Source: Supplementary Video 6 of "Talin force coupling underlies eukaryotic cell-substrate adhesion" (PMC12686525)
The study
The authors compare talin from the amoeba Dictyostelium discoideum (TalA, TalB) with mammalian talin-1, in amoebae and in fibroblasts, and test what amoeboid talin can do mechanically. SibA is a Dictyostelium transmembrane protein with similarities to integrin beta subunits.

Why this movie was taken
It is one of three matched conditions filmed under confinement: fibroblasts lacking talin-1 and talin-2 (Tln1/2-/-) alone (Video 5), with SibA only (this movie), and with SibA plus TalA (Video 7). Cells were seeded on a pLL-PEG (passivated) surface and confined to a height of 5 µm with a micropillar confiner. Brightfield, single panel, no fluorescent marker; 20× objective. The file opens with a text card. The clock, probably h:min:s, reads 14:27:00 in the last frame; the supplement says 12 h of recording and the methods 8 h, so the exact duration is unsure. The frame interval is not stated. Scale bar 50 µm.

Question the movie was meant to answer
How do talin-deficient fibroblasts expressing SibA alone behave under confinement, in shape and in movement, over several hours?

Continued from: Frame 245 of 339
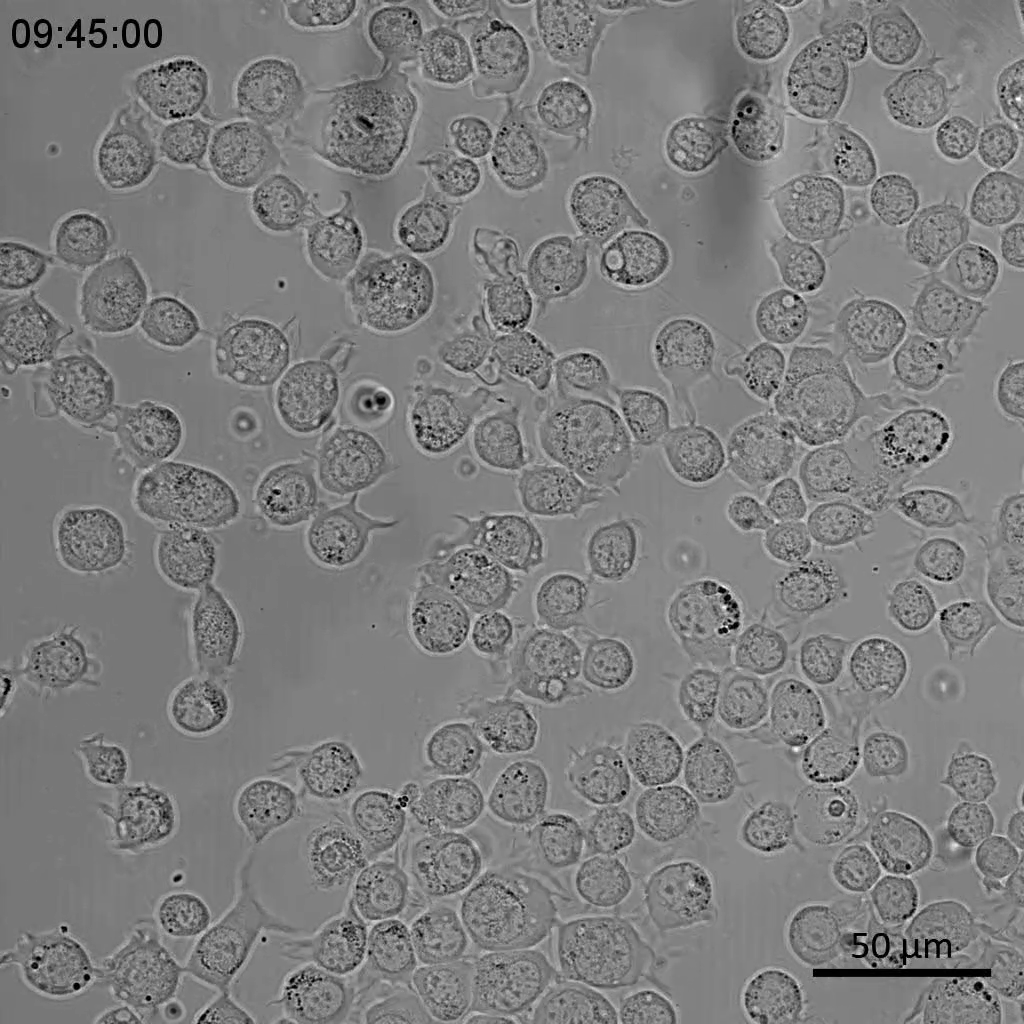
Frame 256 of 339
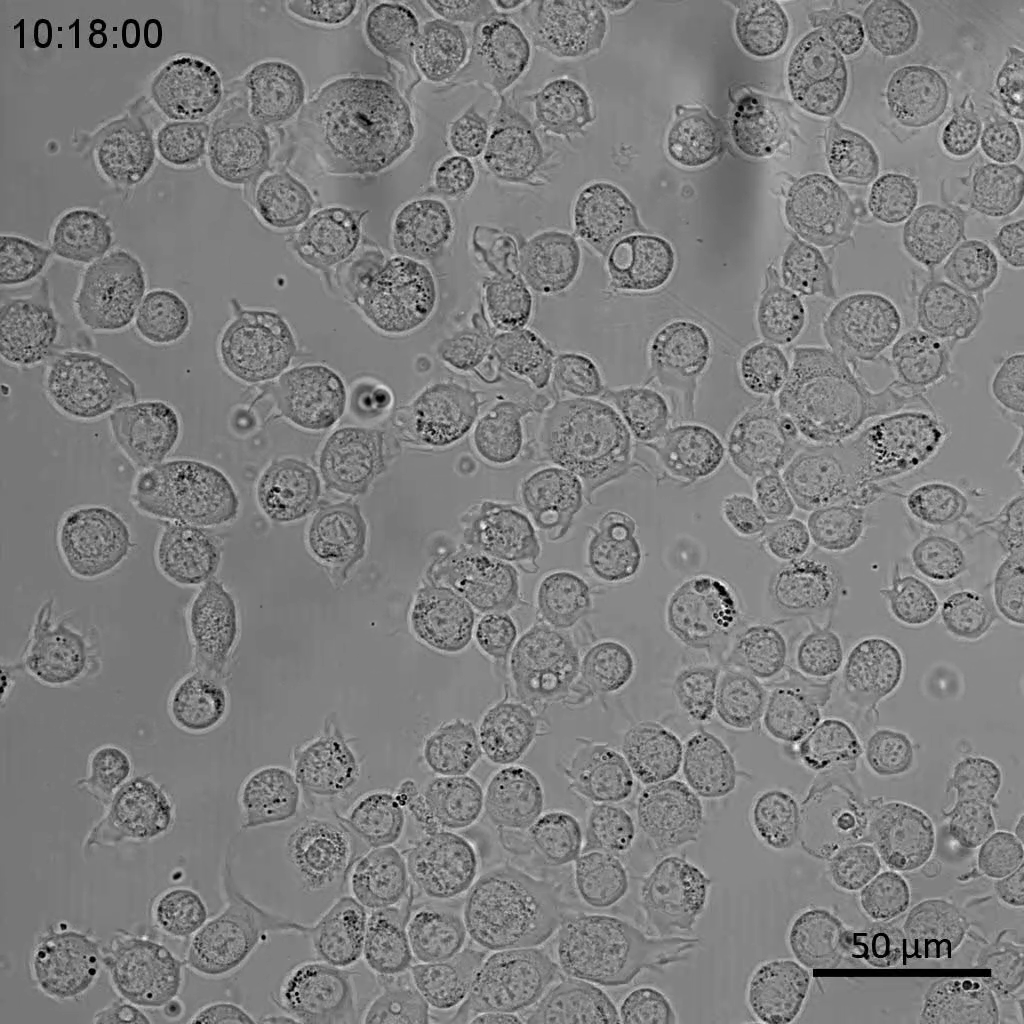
The fibroblasts continue to turn membrane and cortex over without migrating, now past ten hours. Right of the lower cluster, one cell acquires a clear vacuole, about 5-6 µm wide, between 9:51 and 9:57. It extends a curved process from the same side at 10:06, and by 10:18 the vacuole sits in a bulge at that edge. Membrane folding into a macropinosome could link the two, but the closure is not visible, and swelling of an existing compartment would look similar.

The spindly lower-left cell shortens and broadens in place while keeping thin processes, so its fibroblast-like shape was not stable, even with neighbour contact. Conversely, a large cell at the lower edge draws out a frayed tail without following it, and the very large cell near the top rounds and broadens.

The swollen cell at lower right stays broad and pale, with its remaining granules pushed to the rim and its dense, shrunken nucleus unchanged, which fits a dead or dying cell. The granular neighbour above contracts into an angular shape, while the spikes around the pale outline probably belong partly to its neighbours.

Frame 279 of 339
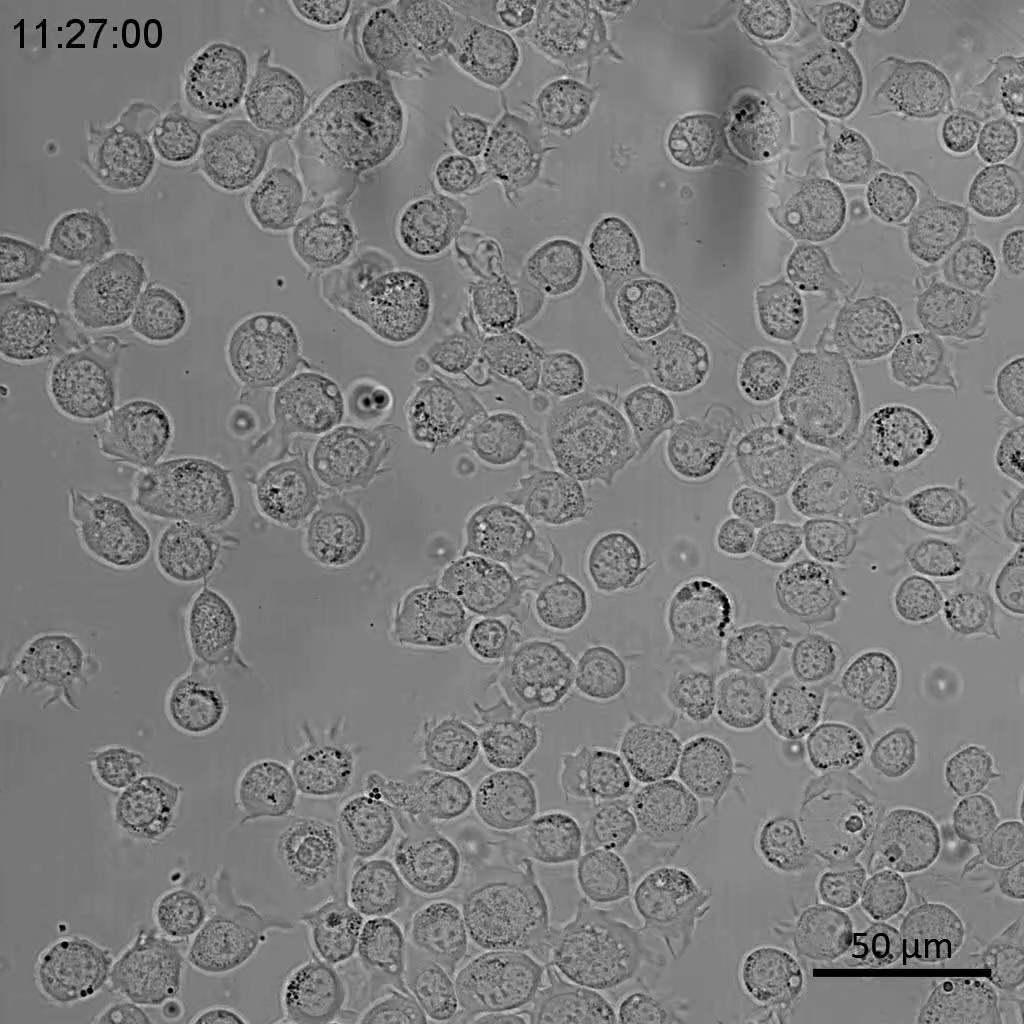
A touching pair of fibroblasts right of the centre achieves a real but slow displacement, while most bodies stay put past eleven hours. The vacuolated member shifts about 13 µm, at roughly 0.2 µm/min, and its partner follows by about 9 µm, tapering toward it. A third cell later extends a broad process to meet them, but most of the shift precedes 11:03, so that process cannot be its main cause. Weak wall friction or pushing between the pair remains possible; in other systems, amoeboid migration is typically far faster.

That cell's large vacuole shrinks progressively to about 3-4 µm, probably by fluid loss or membrane retrieval. In the cell noted last for its bulging vacuole, the bulge is replaced by several smaller vacuoles that become fewer, favouring endocytic processing, perhaps of macropinosomes, over continued swelling.

The large lower-edge cell withdraws its frayed tail and broadens almost in place, again showing extension without effective traction.

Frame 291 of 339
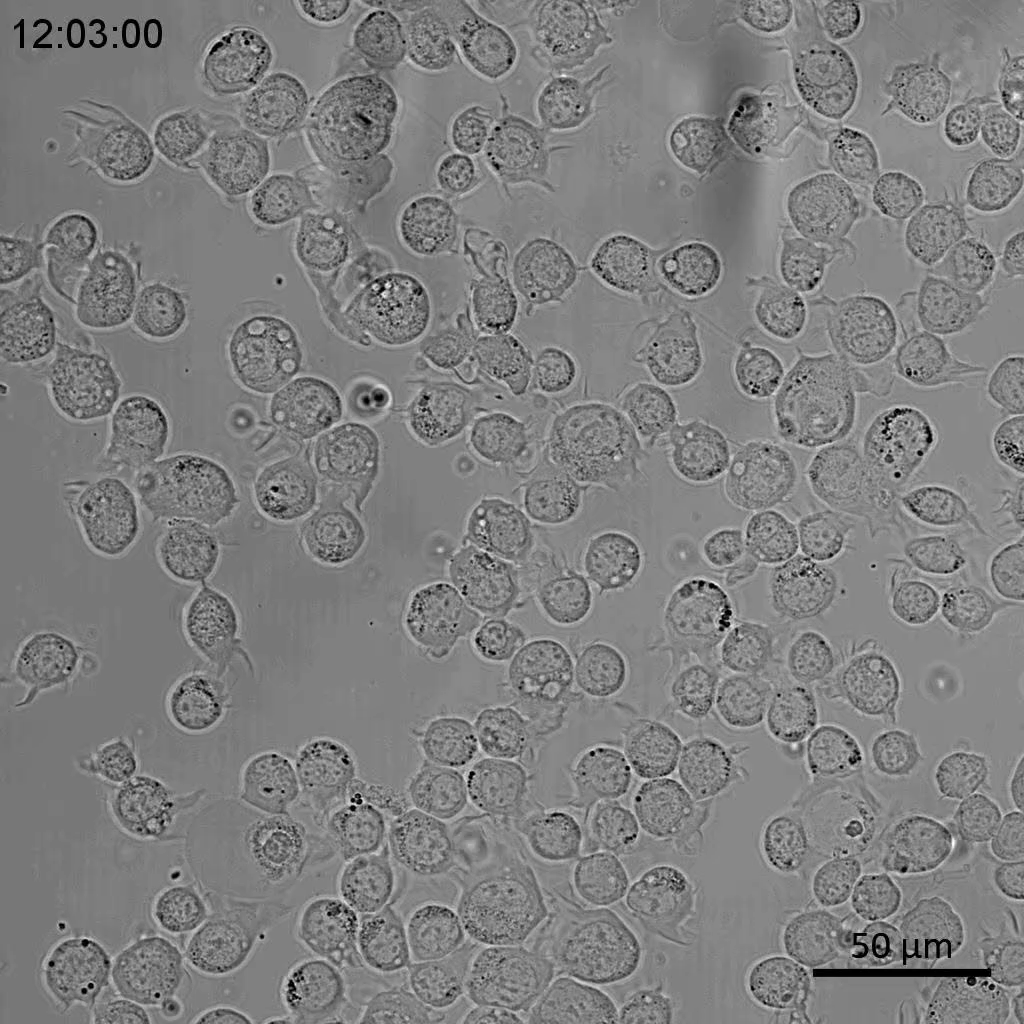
A touching pair of fibroblasts right of the centre again achieves displacement: the vacuolated member breaks contact with the cell below by about 11:39–11:48 and ends about 17 µm away, roughly 0.5 µm/min, while its partner shifts less and the pair swings around. A rotating doublet suggests pulling between the two cells or brief wall friction, not persistent migration. Most other bodies stay put.

Right of centre, two of the three products of the earlier tripartite cleavage join again. They broaden their contact at 11:39 and share one outline by 11:45, with a line still dividing the interior at 11:48; the third stays separate. Late regression through an uncut cytokinetic bridge fits sisters that never left one another, though fusion is possible. This is the third division to reverse, so furrowing seems to work here while the final separation often fails.

Near the lower left, the clear bleb that began to inflate at 5:33 remains beside its granular core as a pale disc over 30 µm wide, with the granules still gathered around the nucleus. More than six hours without retraction favours a dead, swollen cell over thin spreading.

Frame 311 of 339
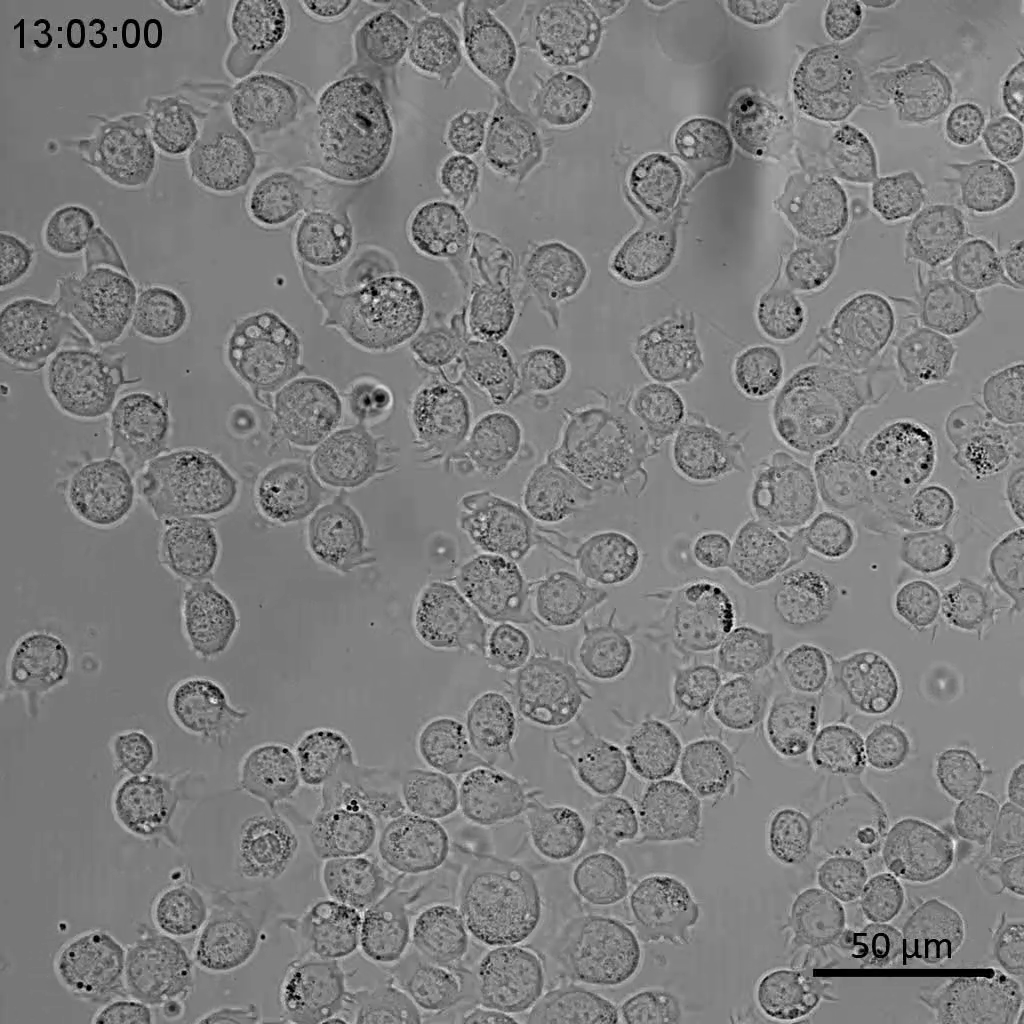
The touching pair right of the centre produces the largest displacement yet: its vacuolated member swings about 90° around its partner, moving roughly 25 µm at about 0.5 µm/min from 12:12 onward, while the partner shifts only about 6-8 µm. They stay joined by a narrow neck, so cell-cell contact could supply the anchor the passivated walls lack, although wall friction remains possible. A neighbour's long process toward them is clear only at the end, so it is unlikely to have driven the swing.

Elsewhere, protrusion still fails to carry bodies: the very large cell near the top extends a broad process through about 12:33 and withdraws it by 13:03, in place.

The pale disc around the lower-left granular core persists with little change, so its membrane has probably not ruptured. At the right margin, a granule-rich cell blebs vigorously around 12:21–12:45, then gathers its granules into a clump beside clear lobes. That repeats the order seen in the lower cluster, blebbing followed by clear swelling, and so suggests another early death. Such losses may reflect prolonged confinement.

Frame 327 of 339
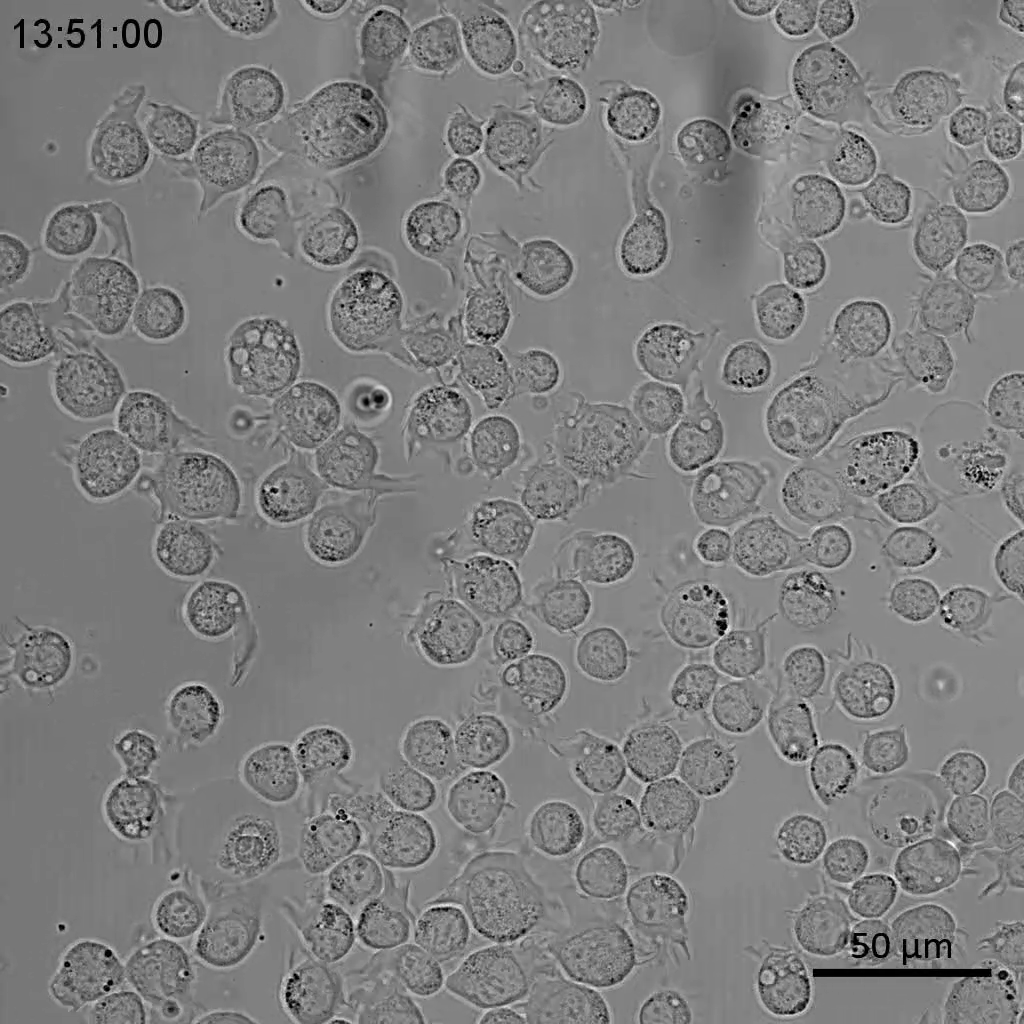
A few fibroblasts gain real ground while most still only change shape. In the joined pair, the upper member pulls away from its partner by roughly 20 µm, about half of it before 13:12, then creeps on. Their neck stretches into a long tether while the lower body hardly shifts, so the partner may restrain it more than propel it; brief neighbour contacts or wall friction could help.

At the right, the granule-clumped cell inflates a clear, granule-free bleb to about 30 µm, strengthening the case for swelling death. Several cells on its inner side shift away, but a vacuolated cell beyond them moves farthest, about 16 µm at 0.3 µm/min, so bleb pushing alone cannot explain its travel. The older pale disc around the lower-left granular core remains in place, showing that such a blister can last for hours.

By contrast, the lowest left-chain cell grows a curved tail of about 20 µm, mostly after 13:36, without following it: extension still outpaces traction.

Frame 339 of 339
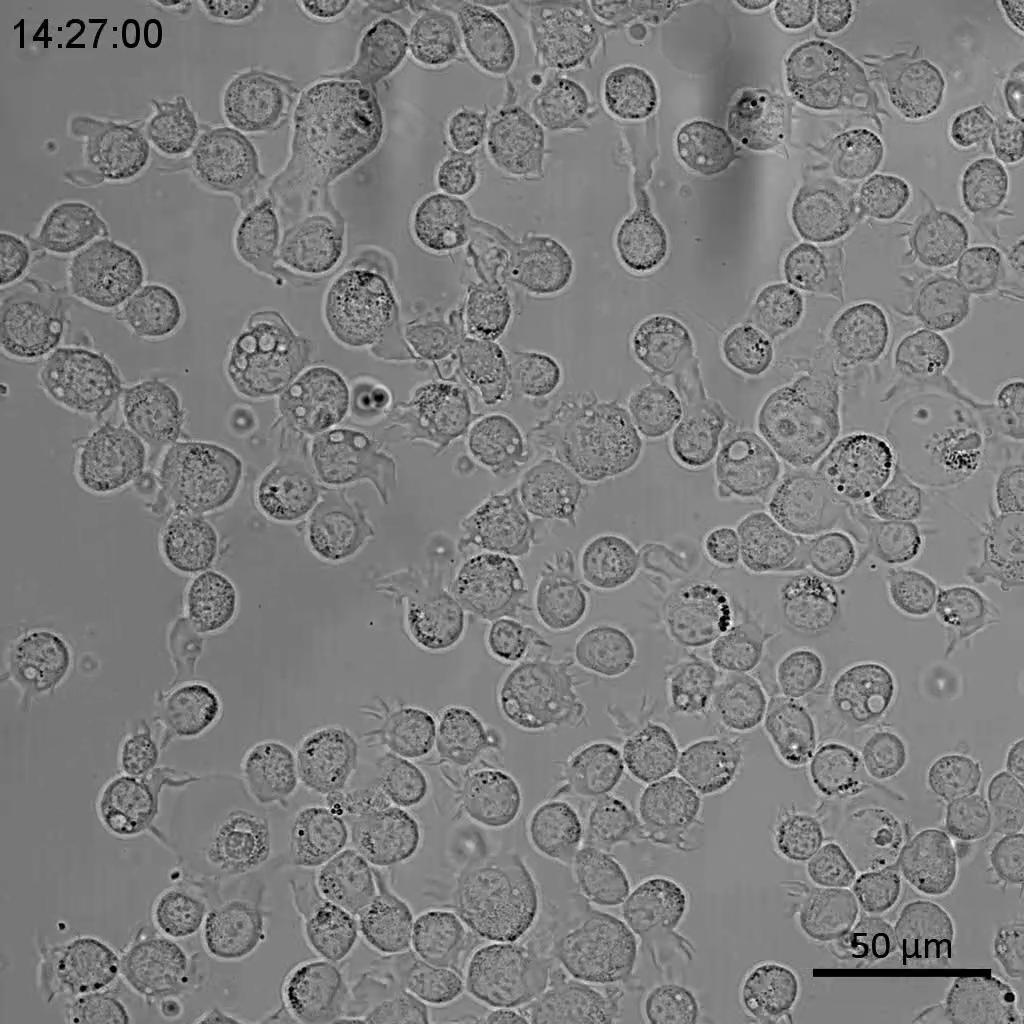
The fibroblasts end the recording much as they began: cortically active, mostly rounded and largely non-migratory. The lowest left-chain cell shows why grip looks limiting: its roughly 20 µm tail points to one side at 13:57 and the other by 14:03, then reaches toward the cell below while its body barely shifts. Sweeping or rapid replacement would both imply weak anchorage.

The very large cell near the top sends a broad process onto two neighbours from about 14:09 without following it, while a large nucleated cell at right redirects its lobe in place. In the tethered pair, separation grows only about 6 µm more and the neck thins but holds, which suggests a dwindling pull.

The swollen cell at right keeps its clear bleb, and the lower-left disc persists, so neither has clearly ruptured; the pale lower-right cell contracts.

SibA alone therefore supports no sustained migration here, although whether it adds anything requires the talin-null control.

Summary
Without talin, integrins lack their main mechanical link to actin, so protrusions should generate little traction on passivated walls. SibA did not visibly restore that link: these fibroblasts stayed mostly round from the start to 14:27. Their cortex was nevertheless active. Fine spikes, common at 0:48, were joined by 5:06 by tails, skirts and sheets, which formed, reversed and retracted while bodies kept largely the same neighbours. Even extensions lasting close to an hour did not tow their cells, so poor force transmission probably limits movement more than protrusion does.

The cortex could also furrow. Probable divisions occurred at 18–21, 45–48 and 54–63 min, and one cell cleaved three ways around 2:09–2:27. The products of the first stayed two cells, but sisters from the other three rejoined by about 4:00, 7:03 and 11:45, so final separation often failed. The main displacements were local, such as a vacuolated cell swinging about 25 µm around its partner after 12:12, then a pair separating to leave a thin tether. At least three cells blebbed, then swelled and paled, from about 5:06, 8:09 and 12:21, probably dying; a shrunken cell was probably engulfed at 1:09–1:15.

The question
Talin-deficient fibroblasts with SibA alone remain rounded, change protrusions repeatedly and rarely travel. The movie answers this clearly for most cells: rounded shapes appear at 0:48, 5:06, 10:18 and 14:27 (frames 66, 152, 256, 339). Automatic tracking gives a median displacement of about 1.8 µm in an hour, with nine tenths of tracked intervals below about 4.6 µm. The same measure in Video 5 (talin-null alone) gives a similar upper range, about 5 µm, while Video 7 (SibA plus TalA) reaches about 18 µm, with a median near 6 µm. The card's claim that SibA does not increase migration is therefore supported for these fields. Each condition is one field, the talin-null field is far sparser and contains debris that lowers its median, and crowding could restrain cells here. Fast excursions within the 3 min frame interval could be missed.

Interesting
1. Three of the four divisions followed reversed, in one case about nine hours later. In other work, non-adherent fibroblasts stall at abscission (PMC5823655) and some become binucleate (PMC6702736), so missing integrin signalling is a likely cause; confinement or fusion could contribute. I am fairly sure that sisters rejoined, less sure why. Midbody and nuclear markers, and the same cells with talin or at a greater ceiling height, would test this.

2. Broader sheets and tails became more common between 0:48 and 5:06, whereas the talin-null cells of Video 5 look mostly smooth or spiky in the frames compared. SibA might add weak coupling, or crowding, cell contacts or deposited matrix might favour sheets. The change is fairly clear, its cause a guess. Density-matched fields and traction measurements could separate these.

3. A clear bleb beside a cell that had blebbed hard inflated from 5:33, passed 30 µm and persisted to 14:27, and a right-margin cell repeated the sequence after 12:21. Swelling death fits best, with moderate confidence. A viability dye with membrane and actin reporters would distinguish it from a stable, living bleb.

